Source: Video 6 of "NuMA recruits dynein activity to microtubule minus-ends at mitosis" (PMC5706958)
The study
The authors use laser ablation and live imaging in dividing mammalian cells to ask how the motor dynein and its partners dynactin and NuMA are distributed on spindle microtubules, particularly at minus-ends.

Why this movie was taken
It shows laser cutting of a kinetochore-fiber (k-fiber, a microtubule bundle attached to a chromosome) in a mitotic human RPE1 cell in which NuMA was knocked out with doxycycline-inducible Cas9. The cell expresses 2xGFP-Arp1A, a dynactin subunit (green); microtubules appear orange-red (siR-tubulin dye according to the methods; colour assignment inferred). Cutting creates new microtubule minus-ends inside the spindle. 'X' marks the ablation site, '*' the plus-end of the cut k-fiber, and arrowheads the new minus-end. Single spinning-disk confocal slice, one panel. Clock in min:s, with 00:00 the first frame after ablation; it runs from -01:07 to 03:05. Frames are typically about 7 s apart before ablation and 3.5 s after. Scale bar 5 µm.

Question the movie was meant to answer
In a cell lacking NuMA, where is the dynactin signal in the spindle, and how do it and the cut k-fiber behave before and after ablation?

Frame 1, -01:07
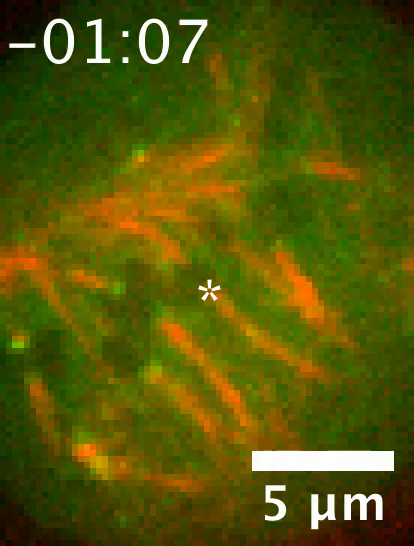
The spindle of this mitotic human cell is built from k-fibers, microtubule bundles whose plus-ends attach to chromosomes at kinetochores and whose minus-ends are normally gathered into two poles. Dynein, a minus-end-directed motor, does much of this gathering with its activator dynactin, reported here by Arp1A. In other work, NuMA binds dynein-dynactin and helps concentrate it at minus-ends, so that one microtubule can be hauled along its neighbour toward a pole. The laser cut will make fresh minus-ends inside a spindle lacking NuMA, testing whether dynactin can still gather there and whether the cut fiber is still transported.

Before the cut, the spindle is already disorganized: separate k-fibers lie at varied angles, and no two clearly focused poles appear, at least in this single slice. The marked fiber runs diagonally from its plus-end at the asterisk, roughly parallel to its neighbours. Dynactin is mostly diffuse in the cytoplasm, with a few puncta. Some sit at the tips of neighbouring k-fibers on the same side as the marked plus-end, beside dim areas that are probably chromosomes, so these are likely kinetochores, a known dynactin site. The opposite, presumed minus-end tips show no comparable enrichment. A brighter spot near a microtubule cluster at the spindle's edge could be a centrosome, but this is a guess.

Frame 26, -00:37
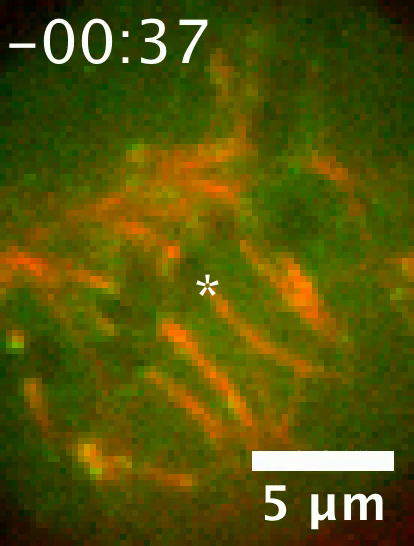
The spindle stays disorganized but mechanically active: k-fibers hold their general arrangement while some bend, and no focused pole forms in this slice. The marked fiber, still uncut, bows gently from about -00:57, with its presumed minus-end half swinging away from the line of its plus-end half. A k-fiber across the chromosome region bends more sharply near its inner tip by -00:47. Bending means these bundles are under uneven load, probably from motors and crosslinkers acting on neighbouring microtubules or from chromosome movement. So losing NuMA has not removed all force from the spindle.

Dynactin still builds up no lasting signal at the presumed minus-ends. Several of the likely kinetochore puncta at neighbouring plus-ends fade. Dynein is known to strip dynactin from attached kinetochores, but in one slice they may simply have left focus. The possible centrosome and a spot near the cell's edge keep their dynactin signal, so bleaching alone is an unlikely cause.

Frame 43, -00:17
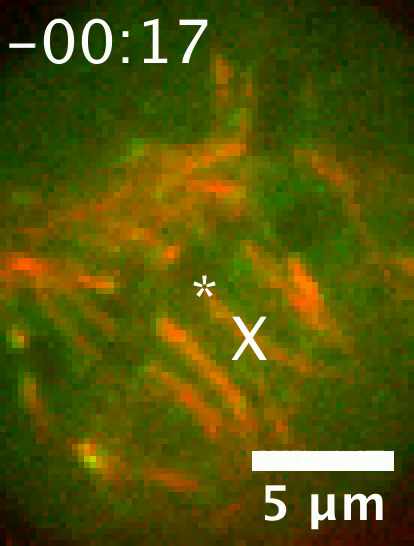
The marked k-fiber is now targeted for cutting while still under uneven load. Its bow has deepened, with the middle of the fiber displaced about 0.4 µm from a straight line by -00:27, up from nearly 0.3 µm at -00:37, and it keeps that shape at -00:17. The X marks the laser target about midway along it. A cut there would leave a stub roughly 2 to 2.5 µm long, attached at its plus-end and carrying a fresh minus-end, and separate it from the outer, presumed minus-end piece.

The fiber's microtubule signal on the two sides of the target differs little from ten seconds earlier, and the parts outside the X still follow one bowed path. So nothing here indicates early laser damage, although the X hides the target itself.

Dynactin shows no lasting enrichment at the neighbouring presumed minus-ends. Its spot at the possible centrosome is now the strongest in the cell, so the reporter can still reveal a local build-up. This is the baseline for judging whether the new minus-end recruits dynactin without NuMA.

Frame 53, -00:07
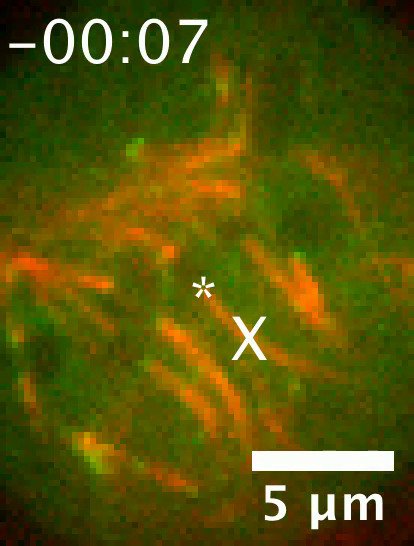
The marked k-fiber is still intact and under load just before the cut. Its two halves line up on either side of the X as one bowed bundle, with the outer, presumed minus-end half bending away from the inner half by the same roughly 0.4 µm as ten seconds ago. Microtubule signal in the inner half has brightened, probably because that part of the fiber tilted more fully into this slice.

The longer parallel neighbour keeps the gentle bow, about 0.25 µm deep, that it already had ten seconds earlier, with slightly more bend near its outer end. Sustained uneven forces therefore act on several fibers, though no focused pole has formed here.

Dynactin still shows no clear build-up at the presumed minus-ends of these fibers. Its spot at the possible centrosome is dimmer and more spread out, perhaps through a focus change. A punctum beside the large microtubule cluster is sharper, and another appears at a neighbouring fiber's presumed plus-end, possibly a kinetochore, but single-frame changes this small are weak evidence of recruitment.

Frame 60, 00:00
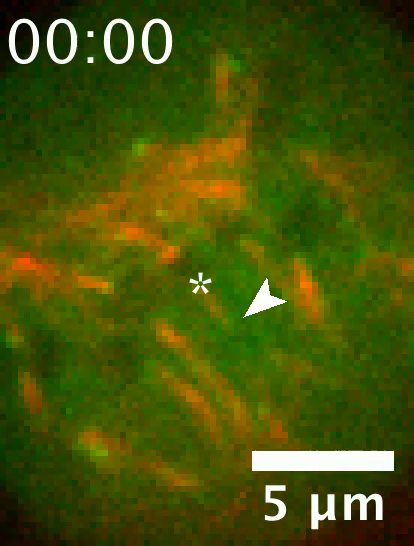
The laser has now severed the k-fiber. A short stub, with about 1 to 1.5 µm clearly visible, remains beside the plus-end, and beyond it lies a gap where the bundle had been continuous. The stub's free tip, by the arrowhead, is the fresh minus-end. It keeps close to the fiber's original line, with no obvious recoil or transport yet.

Only a faint smudge marks the outer half's position. In other ablation work, the piece carrying the new plus-end depolymerizes away quickly while the stub and its new minus-end persist (PMC10348741). However, microtubule signal has fallen across the whole spindle, by nearly half around the cut and about a tenth far away, while Arp1A is unchanged and distant fibers stay sharp. That graded loss points to laser bleaching of the dye, probably with some local microtubule loss, rather than a focus change, so disassembly of the outer half cannot be judged from this frame.

Dynactin forms no distinct punctum at the new minus-end. The area around the cut looks richer in Arp1A, but its level there has not risen; it stands out because microtubule signal fell. The cut is seconds old at most, so recruitment remains untested.

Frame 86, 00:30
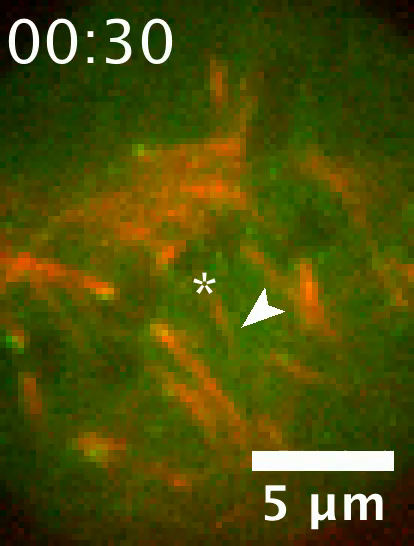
The cut stub is holding its place instead of being hauled toward a pole. In cells with NuMA, other work finds that a new k-fiber minus-end gains dynactin and is pulled poleward, often within tens of seconds. Here, after 30 seconds, the stub's plus-end has barely shifted. Its free end has only swung to a steeper angle, moving a few tenths of a micrometre, as a short fiber pivoting at its kinetochore might.

A dim segment lies where the outer half was, clear from 00:04, so that piece probably survived instead of depolymerizing away, or another fiber overlaps its line. The longer neighbour, bowed before the cut, straightens, and a short, thick k-fiber swings several degrees away from its thinner neighbour. The cut may have released load these bundles shared, though the thick fiber began turning beforehand.

Dynactin builds up no lasting signal at the new minus-end. A small Arp1A spot lies on the stub at 00:15, slightly short of the arrowhead, but is gone by 00:25. Arp1A is clearer at the long neighbour's plus-end, probably its kinetochore, at 00:25. Neighbouring fibers have brightened only partly, and gradually, as expected if bleached dye is being replaced.

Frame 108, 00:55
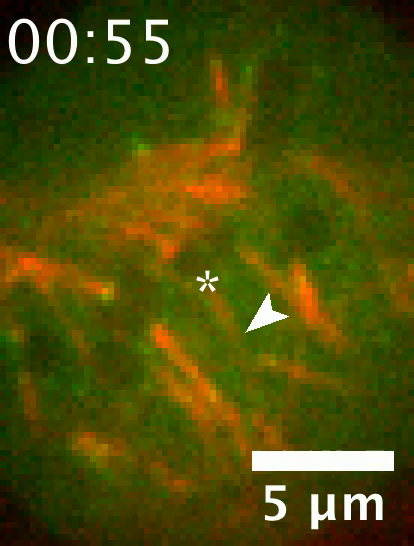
The cut stub still shows no sign of transport nearly a minute after ablation. Its marked ends shift only about 0.1 to 0.2 µm, and the free end swings partly back toward the line of its neighbours. That fits a short fiber held at its plus-end and pivoting, rather than one being reeled in by a motor at its minus-end. The stub nearly vanishes at 00:40 and returns by 00:45, too quickly to read as disassembly and regrowth; tilting through the slice is likelier.

Beyond a gap, the segment on the outer half's old line brightens in step with the surrounding fibers. It persists as a thin fiber, so the outer piece has probably not depolymerized.

Dynactin again fails to accumulate at the new minus-end. Arp1A brightens slightly along the stub at 00:45 but is gone by 00:55. A k-fiber tip beside the chromosome region and a tip at the large cluster's edge keep theirs, while the possible centrosome's spot fades, through loss of dynactin or focus.

Elsewhere, the short, thick k-fiber reverses its earlier swing and rotates back toward its thinner neighbour. Local forces or crosslinking can probably still align fibers without NuMA, but no pole forms here.

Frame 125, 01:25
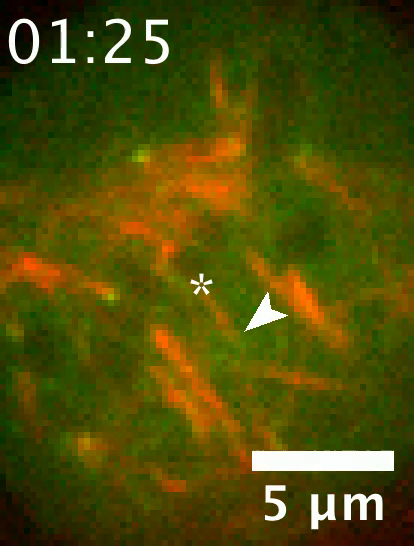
The cut k-fiber is persisting as a stable stub that is not transported. Its marked ends stay about 2.2 µm apart from 00:55 to 01:25, so the new minus-end is not measurably disassembling or regrowing. The stub turns a few degrees into closer line with its neighbours, this time because its plus-end shifts about 0.2 µm while the minus-end stays nearly still. That qualifies my earlier picture of a pivot fixed at the kinetochore: both ends have some play, perhaps as the chromosome moves. The probable outer segment shifts about 0.3 µm farther from the stub, so the two are not moving as one fiber.

Dynactin still forms no lasting punctum at the new minus-end. Arp1A brightens weakly at 01:05 near the outer segment's inner tip, and more strongly near the short, thick k-fiber's plus-end, then fades at both by 01:25. The punctum at a k-fiber tip beside the chromosome region, probably a kinetochore, persists.

The short, thick k-fiber keeps rotating, by about 17° over this half minute, and now lies nearly parallel to its thinner neighbour, close to its orientation before it swung away. Crosslinkers or other motors probably align fibers locally here, but the fibers still do not converge into a pole.

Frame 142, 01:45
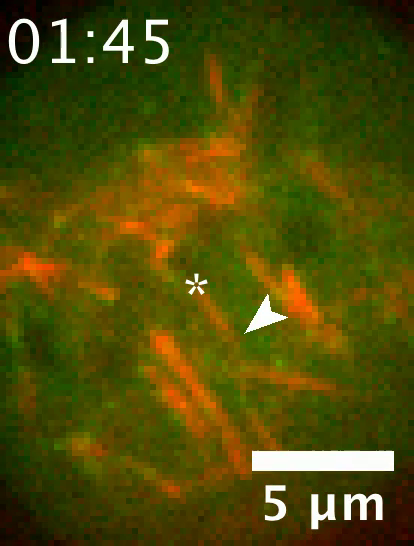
The cut k-fiber remains a stable, untransported stub nearly two minutes after ablation. Its minus-end moves less than 0.1 µm, while its plus-end shifts about 0.2 µm away from it, mostly by 01:35. Neighbouring fibers drift the same way by about 0.1 µm, so part of this is common movement of the spindle. The marked ends separate from about 2.2 to 2.4 µm, which could reflect a little plus-end growth, but is too close to the resolution limit to establish. A motor reeling in the new minus-end should displace that end instead.

Dynactin still forms no punctum there. Arp1A appears weakly at the inner tip of the probable outer segment at 01:35; by 01:45 it has left that tip, and a brighter spot lies farther along the same segment, but neither marks the stub's end. The probable kinetochore punctum I called persistent also fades by 01:45, so its dynactin has either left or drifted out of this slice.

The short, thick k-fiber has largely stopped rotating and stays aligned with its neighbour. Probably crosslinkers can hold fibers side by side here, without gathering them into a pole.

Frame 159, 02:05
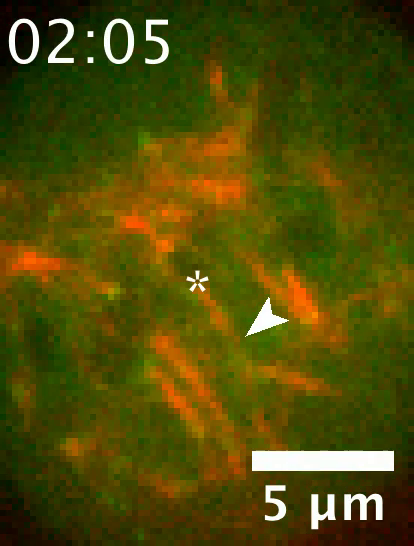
The cut k-fiber remains a stable, untransported stub two minutes after ablation. Its marked ends each shift only about 0.1 µm, mainly in opposite directions along the fiber, so nothing is reeling in the minus-end. Their separation has crept from about 2.2 µm at 01:25 to 2.6 µm. That would fit slow plus-end growth in a fiber whose minus-end is not disassembling; in spindles unfocused by blocking dynein-dynactin, cut k-fibers regrow at about 0.4 µm/min (PMC10348741). But the stub's outer tip is faint, so dye recovery, tilt or marker placement could account for it.

Dynactin still forms no punctum at the new minus-end; Arp1A nearby is only diffuse. By contrast, Arp1A returns by 02:05 to the probable kinetochore beside the chromosome region that had lost it at 01:45, so that loss was temporary or a focus change. The reporter can therefore still reveal local binding late in the movie, making bleaching an unlikely reason for its absence at the cut.

The short, thick k-fiber stays alongside its thinner neighbour, and other fibers hold their arrangement, again without converging into a pole.

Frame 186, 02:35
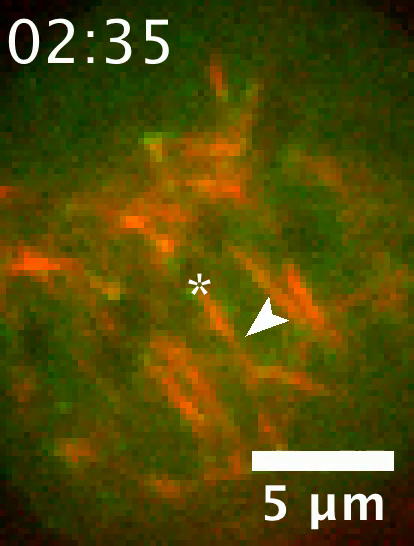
The cut k-fiber is still a stable, untransported stub two and a half minutes after ablation. Its minus-end has not measurably moved, while its plus-end drifts back about 0.1 µm toward it, reducing the marked length from about 2.6 to 2.4 µm. That weakens my suggestion of slow plus-end growth; small chromosome movements, tilt or marker placement explain the fluctuation as well.

The stub brightens, probably partly because the dye is still recovering, and a faint microtubule strand extends beyond its minus-end toward the inner tip of the thin fiber on the outer half's old line, visible at 02:15 and again at 02:35. If that fiber is the outer half, a few microtubules may bridge the two pieces, having escaped the cut or regrown, but overlap in this slice is possible, and any such link is not producing transport.

Dynactin still forms no lasting punctum at the new minus-end: Arp1A brightens midway along the stub at 02:25, then lies only beside it. The probable kinetochore punctum dims but remains, and Arp1A sharpens again at the same tip on the large microtubule cluster's edge. Without NuMA, local dynactin binding therefore still occurs elsewhere.

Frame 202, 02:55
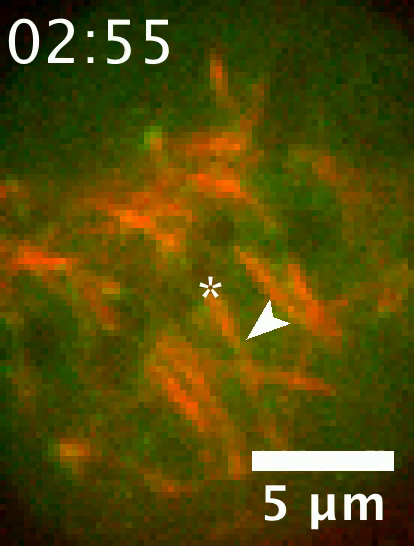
The cut k-fiber is still an untransported stub nearly three minutes after ablation, but its plus-end is moving again. That end shifts about 0.4 µm sideways, most of it by 02:45, while the new minus-end moves only about 0.1 µm. Neighbouring fibers move about 0.1 µm, so this is not just spindle drift. The stub therefore swings several degrees about its minus-end, probably because its chromosome is moving. Its marked length returns to about 2.2 µm, as at 01:25, so the earlier lengthening was not sustained growth.

The faint strand from the minus-end toward the probable outer segment persists throughout. Chance overlap is now a little less likely, and a few microtubules or crosslinkers may tether that end without hauling it.

Dynactin still forms no punctum at the minus-end. Arp1A briefly marks the plus-end of the thinner fiber beside the short, thick one at 02:45, then fades, while the fiber tip in the large microtubule cluster keeps its signal. A fiber in that cluster tilts and shows a curved extension around the chromosome region, so forces still act here without focusing a pole.

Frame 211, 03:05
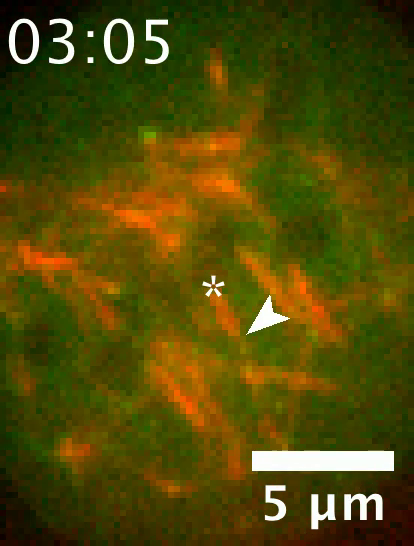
The cut k-fiber ends the movie as a stable stub, neither hauled away nor visibly disassembled three minutes after ablation. Its marked ends shift only about 0.1 to 0.2 µm, and their separation is about 2.1 µm, close to the 2.2 µm at 01:25. Since the cut, the new minus-end has moved only about 0.6 µm in all. The faint strand beyond it has nearly disappeared, leaving a gap before the probable outer segment's inner tip. That weakens my tether idea; chance overlap or a few transient microtubules are as likely.

Dynactin still forms no punctum at the new minus-end, while Arp1A stays concentrated at the fiber tip in the large microtubule cluster and, more weakly, at a k-fiber tip beside the chromosome region. The reporter therefore still marks local sites, but the cut end has not become one.

Neighbouring fibers keep their arrangement without a focused pole. Together this fits NuMA being needed to load dynactin on minus-ends so that dynein can transport them, although one cell in one slice cannot exclude weak or brief binding.

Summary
In a normal spindle, dynein-dynactin helps gather k-fiber minus-ends into poles, and other work shows NuMA targeting it there. In this NuMA-knockout cell, the k-fibers lie at varied angles without a focused pole in this slice from -01:07 onward. They still bend and shift, so forces remain. Dynactin is mostly diffuse, with spots at some fiber tips, probably kinetochores, and at a possible centrosome.

The laser cuts the marked k-fiber just before 00:00, leaving a short stub with a new minus-end. Microtubule signal falls most near the cut and recovers over about two minutes, probably dye bleaching and replacement. A thin segment remains on the outer half's line, and the bowed long neighbour straightens by 00:30. Over three minutes the stub swings a little, and by 02:55 its plus-end has shifted sideways, but its minus-end moves only about 0.6 µm and is not hauled to a pole. Its marked length rises from about 1.9 to 2.6 µm by 02:05, then returns to 2.1 µm, so neither sustained growth nor disassembly is established. Dynactin never forms a lasting spot at the new end, and the surrounding spindle stays unfocused through 03:05. Known minus-end stability and lost dynein recruitment would explain both the stub's persistence and its immobility.

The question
Before ablation, dynactin is diffuse, with spots at probable kinetochores and a possible centrosome, but no lasting enrichment at presumed k-fiber minus-ends (-01:07 to -00:07). Afterward, the new minus-end gains no lasting dynactin, and the cut k-fiber stays near its original place (00:30, 00:55, 02:05, 03:05). Spots elsewhere, especially at a fiber tip in the large microtubule cluster, show that the reporter can still reveal local binding. By contrast, in the study's NuMA-containing PtK2 cell, Arp1A marks the new minus-end by about 10 seconds and travels with it about 2 µm poleward within a minute.

The movie answers clearly for this fiber, but only partly for NuMA's role: that comparison is a different cell type, there is no rescue here, and one slice could miss weak, brief or out-of-focus binding. Residual microtubules across the cut could also have restrained the stub.

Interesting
1. The thin fiber beyond the cut, faint at 00:04 and clear by 00:55, continues the outer half's line from -00:07. It is probably the outer half, although a cut k-fiber's new plus-end side usually depolymerizes away (PMC10348741). The cut may have been incomplete, or the bundle may contain microtubules of mixed polarity or overlap another fiber. Moderate confidence in continuity, low in mechanism; test with z-stacks and photomarked tubulin.

2. A short, thick k-fiber swings about 20° away from its thinner neighbour, beginning before the cut and continuing to about 00:25, then turns back into line by 01:25 and remains nearly parallel. Crosslinkers or motors such as kinesin-5 or HSET could align fibers without focusing poles, though chromosome movement could do it too. Alignment is moderately sure, mechanism low; test by inhibiting each motor and cutting neighbours.

3. Arp1A comes and goes at several probable kinetochores, and fades at the possible centrosome after about 00:40, yet one tip at the large cluster's edge carries it for nearly the whole movie. This could reflect changing attachment and NuMA-independent binding, or focus drift. Low to moderate confidence; test by three-dimensional imaging with kinetochore, centrosome and attachment-state markers.

